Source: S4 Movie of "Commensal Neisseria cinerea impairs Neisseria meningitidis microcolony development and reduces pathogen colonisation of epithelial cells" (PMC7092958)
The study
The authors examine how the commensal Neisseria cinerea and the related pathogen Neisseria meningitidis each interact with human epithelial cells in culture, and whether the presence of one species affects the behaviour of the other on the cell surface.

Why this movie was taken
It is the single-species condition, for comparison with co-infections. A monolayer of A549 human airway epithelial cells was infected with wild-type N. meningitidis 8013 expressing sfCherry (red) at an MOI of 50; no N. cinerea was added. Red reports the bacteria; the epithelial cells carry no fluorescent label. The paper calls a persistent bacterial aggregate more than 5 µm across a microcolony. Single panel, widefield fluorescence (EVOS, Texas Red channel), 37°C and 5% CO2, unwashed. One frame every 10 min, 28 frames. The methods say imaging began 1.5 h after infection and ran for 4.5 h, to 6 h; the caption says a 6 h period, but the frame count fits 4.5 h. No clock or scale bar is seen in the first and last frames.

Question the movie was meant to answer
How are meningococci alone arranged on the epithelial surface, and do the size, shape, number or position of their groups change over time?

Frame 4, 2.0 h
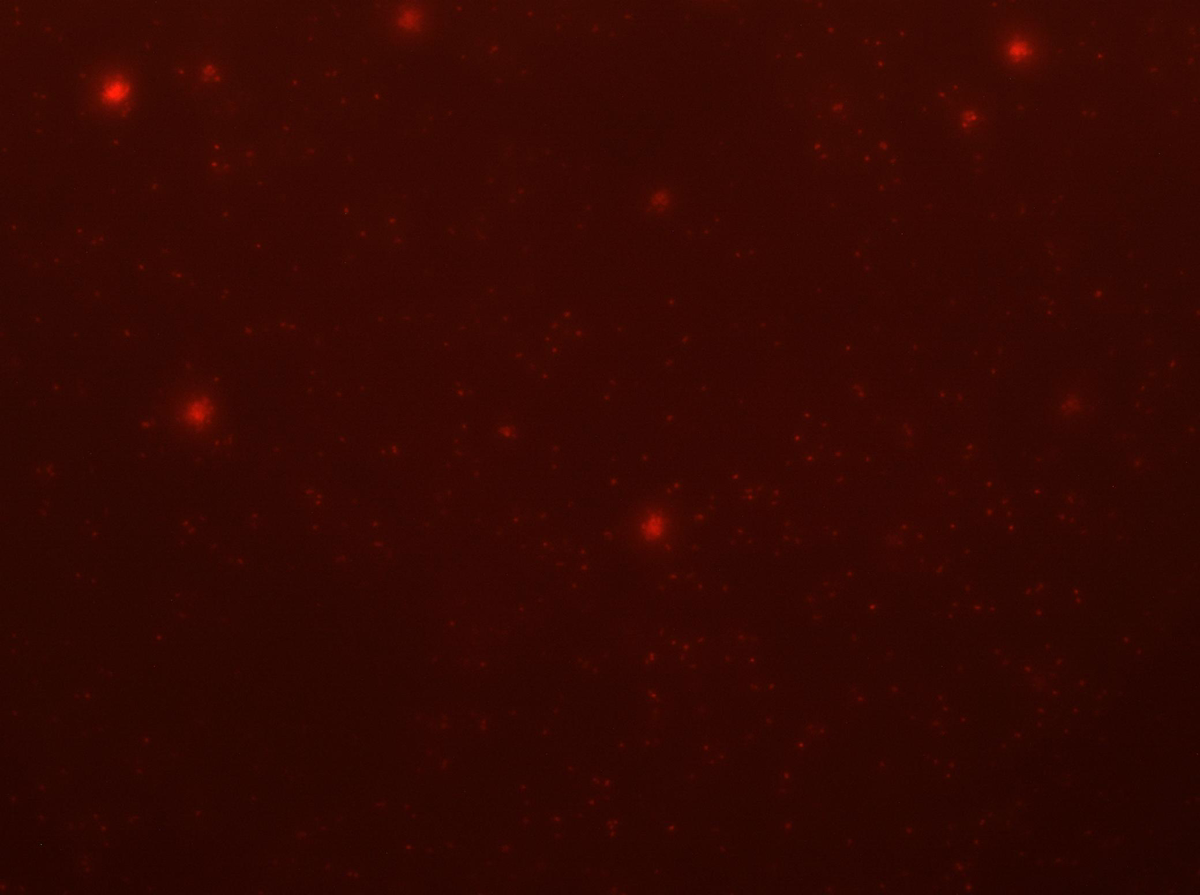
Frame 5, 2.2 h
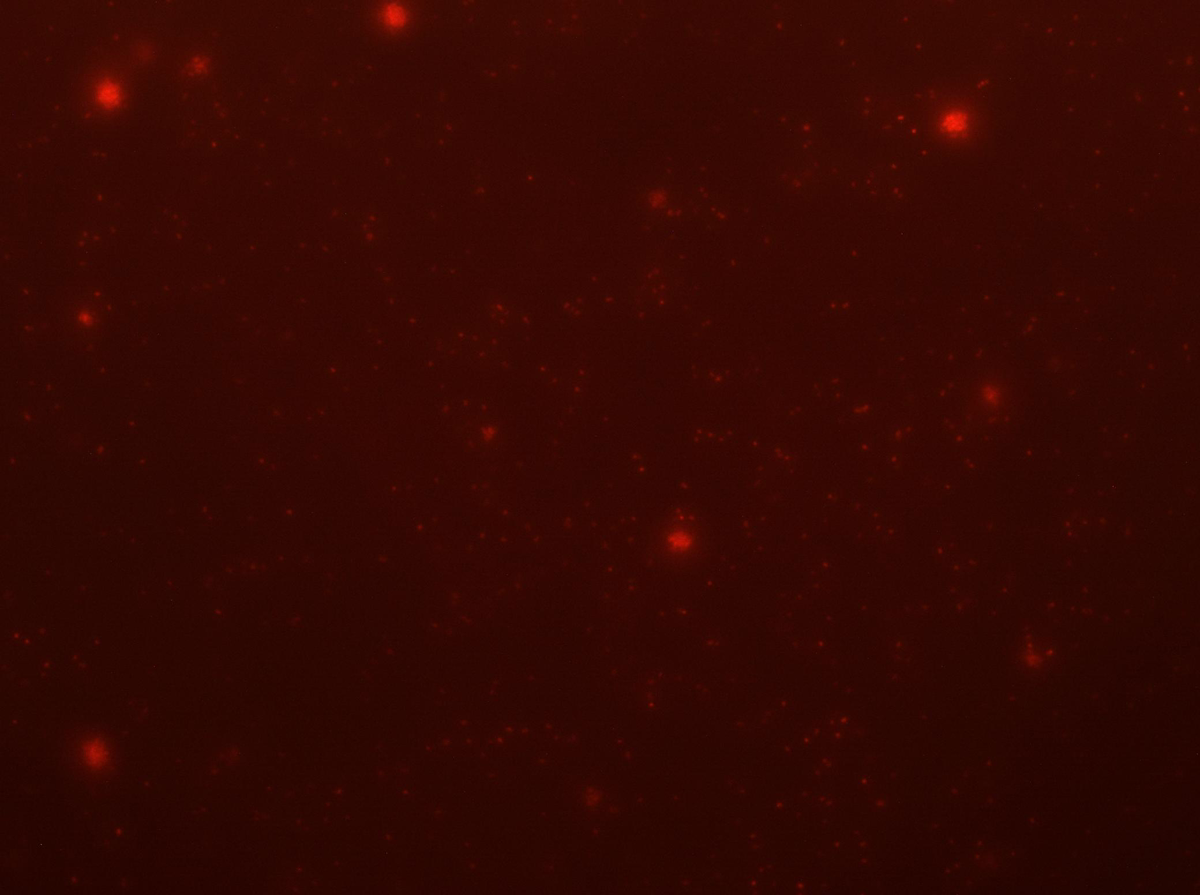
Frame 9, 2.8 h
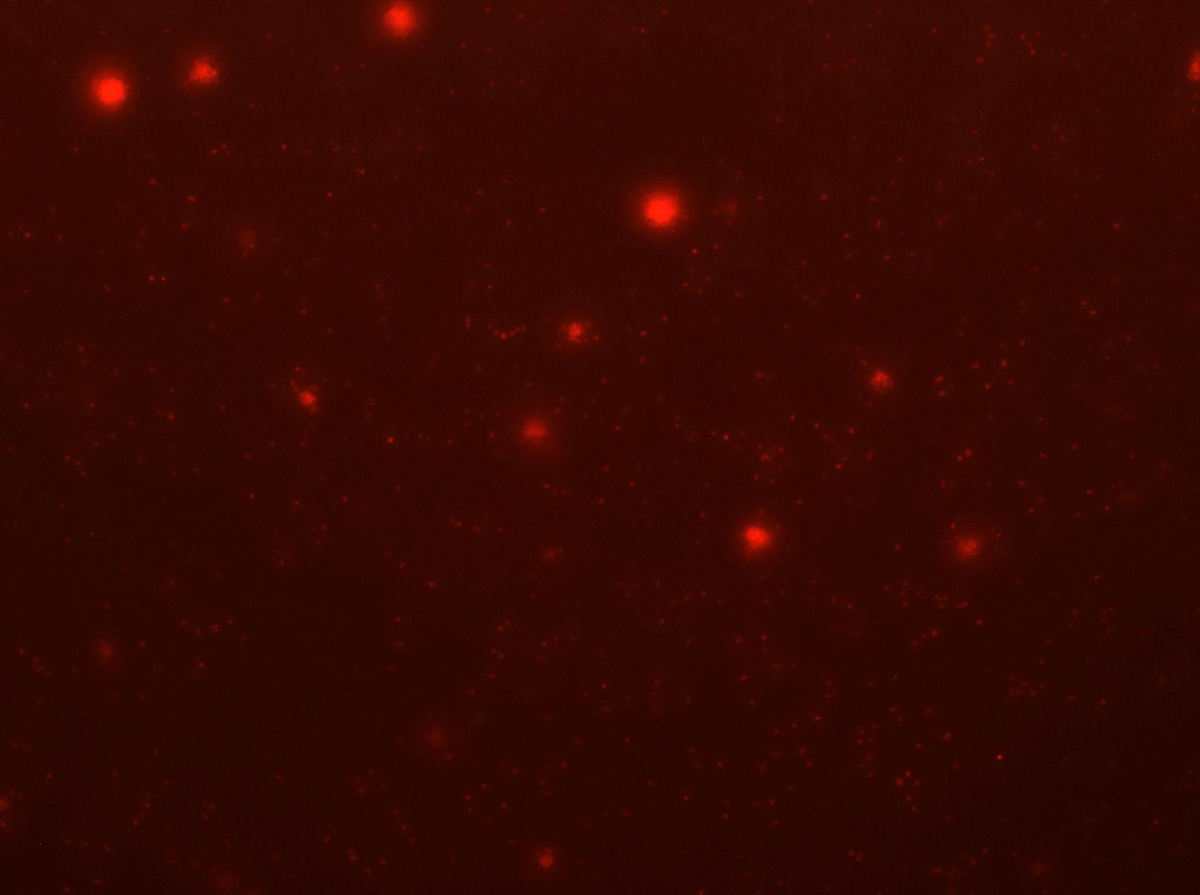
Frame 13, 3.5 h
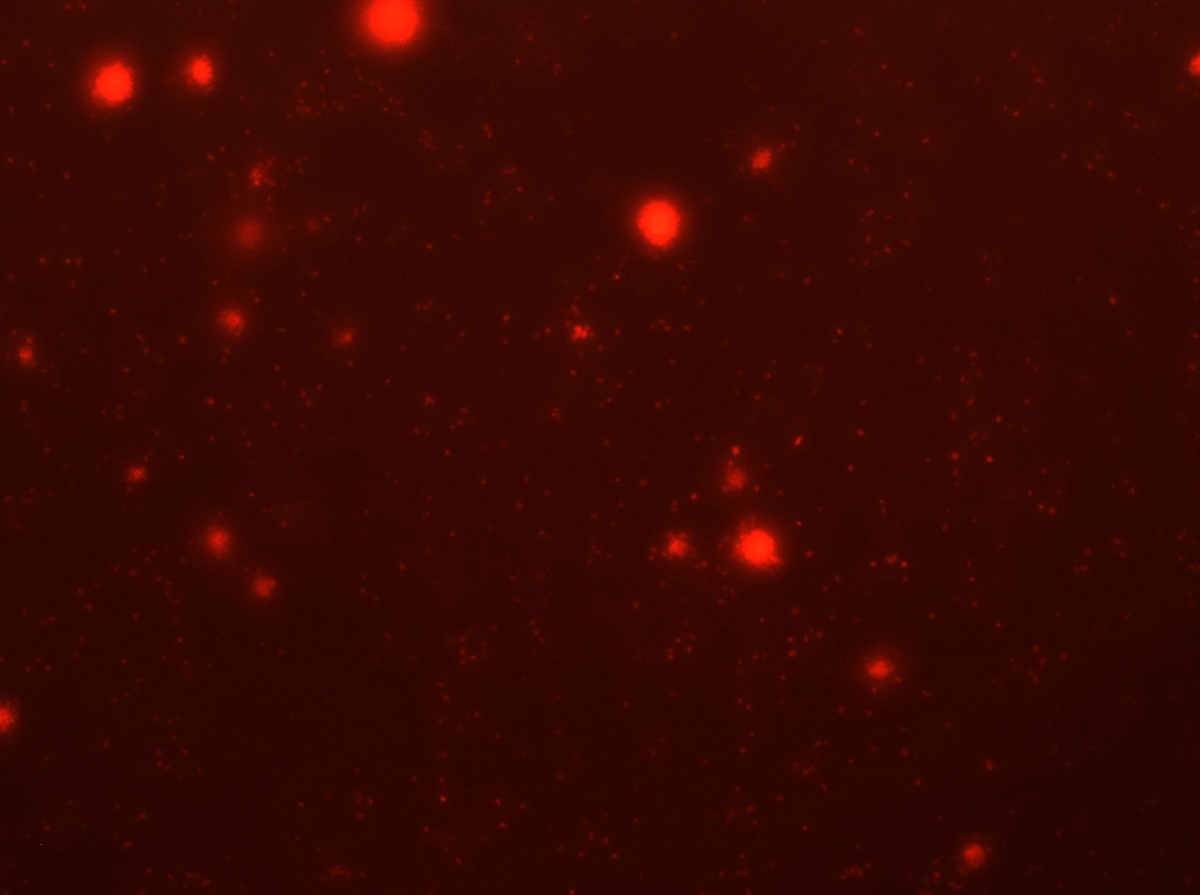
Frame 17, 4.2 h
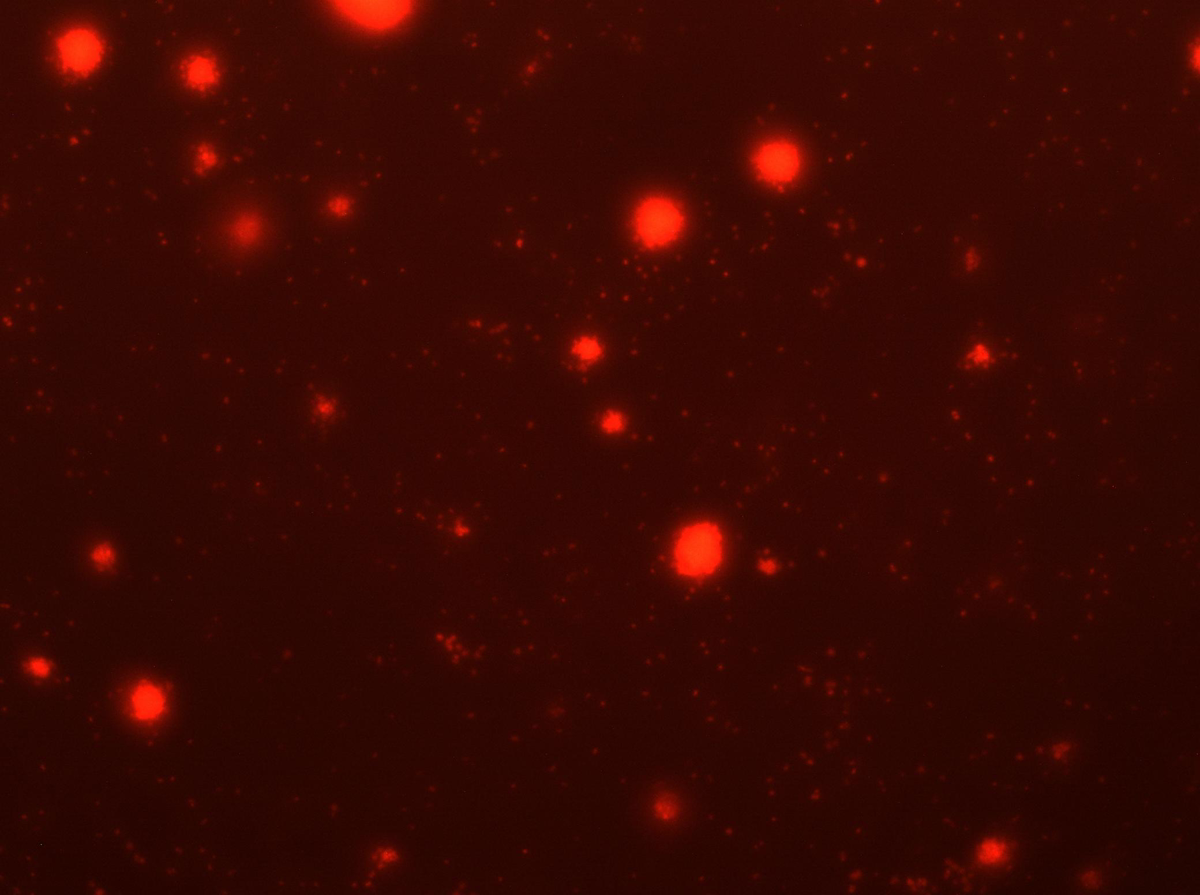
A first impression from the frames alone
Large free aggregates travel mostly in one shared direction, suggesting flow or tilt delivers meningococci to held microcolonies. Seen in frames: if nearest plausible matches are linked, many fast displacements point leftward and downward. The upper-right aggregate steps that way at 2.0, 2.2 and 2.3 h, in line with the site that brightens at 2.5 h. The upper-edge arrival of 2.3 h lines up with the very bright body near the corner pair at 2.5 h, which is then gone. A small group right of centre shifts the same way from 4.2 to 4.7 h, as does one that could run from the centre to the lower left at 4.2-4.5 h. The giant mass (4.5-4.8 h) and the right-edge mass (4.5-4.8 h) also move this way together although far apart, while held microcolonies stay put. Inference: crawling on pili should give independent directions, so a shared bearing suggests convection, plate tilt or rolling, with adhesion acting as the catch. This would change the reading of aggregate mobility and capture as purely bacterial behaviour, and would matter when comparing co-infections. Identities are not certain at ten-minute sampling, and the light budget at 2.5 h does not fit this linkage well.

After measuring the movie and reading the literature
Free bacterial clumps drift weakly leftward
In one movie of meningococci alone, 50 of 75 linked moves by bright loose clumps go leftward; passive drift in the dish is a plausible but untested cause, and the pattern was not detected in two co-infection movies.

Two limits come first. No test available here can show whether the movement is passive, and the steady-drift prediction that could be tested failed: over two intervals the leftward signal is absent, and the only nominal signal points up. There is also only one movie of meningococci alone.

In that movie, microcolonies either hold a site or shift by tens to hundreds of pixels and leave or fuse. The first reader saw a shared left-and-down direction. Among bright linked steps, 50 of 75 go left and 38 of 75 go left-and-down; 25 go right. Without linking, pairs of similar unheld objects also lean left (165 pairs, mean vector 0.21, bearing 187 degrees, 18 of 25 intervals). Frame-order shuffling does not reproduce this (0 of 1000 linkage-free; p=0.003-0.007 with links), and no single interval or very bright body accounts for it. Held bodies have no net motion, so the stage did not move. The leftward bias is therefore real in this field. Its downward part is weaker, and 'mostly one direction' is too strong.

Two named masses are secure. The right-edge mass crosses the field and fuses with a resident; the top-edge mass moves left and down, then is gone. The frame 6 to 7 link is not secure. While both giants went left, a lower-left body was linked rightward. Consecutive steps agree in the bright set (18 of 24 positive) but hardly in the wider one (29 of 48), and directions agree no better within an interval than across the movie.

Intermittent passive transport is my leading explanation, at about even odds. The masses look tens of micrometres wide (provisional scale), whereas gonococcal microcolonies on glass stop moving above 3.5 um radius. Convection, local slope and stage jolts cannot be separated. The bearing was not found in 2 of 2 co-infections, with good power only if about 30% of objects drifted, so plate-wide tilt is less likely and a one-field accident remains possible.

The paper reports scalar distance, not direction. Its alone condition includes rare large jumps like these, but most steps are 1-10 um, so drift cannot be claimed to explain its twofold motility difference. Thermal drift was already controlled in related work. What is left is a modest caution: report direction as well as distance. Beads, plate rotation, non-retracting bacteria and 5-10 s sampling would decide it.

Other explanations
1. Independent pilus- or cell-driven movement, or chance agreement in one field: about 28%. For: lag-2 failure, low persistence in 48 step pairs, counterexamples, not repeated in 2 of 2 co-infections. Against: shuffle and sign-flip tests. Single-cell meningococcal speed of about 1.6 um/s means speed cannot exclude crawling.
2. Whole-plate tilt: about 8%. For: mean leftward component grows with flux, 0.18-0.23 in dimmer classes to 0.45 (14 links) and 0.68 (4 links). Against: no such bearing in S5 or S6, though their plate and orientation are unknown and their clumps smaller.
3. Mislinking, edge influx or analysis choices: about 13%. For: several thresholds were tried; short-range p is not significant; objects enter and leave. Against: linkage-free test and frame shuffles.
4. Stage drift: about 1%, rejected by held bodies.

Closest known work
Nearest opened: PMC4565587. N. gonorrhoeae microcolonies on glass and plastic move, merge, then stop above about 3.5 um radius; data were taken only after thermal equilibration, when no drift was measured. Same: mobility, merging and drift as a confound. Left as new: a leftward bias of loose meningococcal aggregates on A549 cells in one published movie, with very large masses moving.
PMC7092958 (source, opened): same movie; distance and fusion, not direction.
PMC4449605 (opened): single-cell twitching, random walk with short persistence; not aggregates.
PMC2642725 (opened): colony holding under imposed shear, not drift in a static dish.
PMC5383330 (opened) and PMC8445170 (opened): microcolony dispersal; passages read do not treat direction.
PMC8481357 (search listing only): self-propelled merging microcolonies of a gliding bacterium.

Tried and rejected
All-object displacement histogram: swamped by false pairs. Stage drift: rejected. Very bright bodies or any one interval alone as the cause: rejected. Lag-2 persistence of a leftward drift: not found; nominal signal points up (my first draft wrongly said down). Same-interval coherence: not found. Creep of held bodies on the same bearing: none. Frame 6 to 7 edge-body link: not secure. Same bearing in S5, S6, S1: not found. Literature searches for convective drift of such aggregates: nothing close.

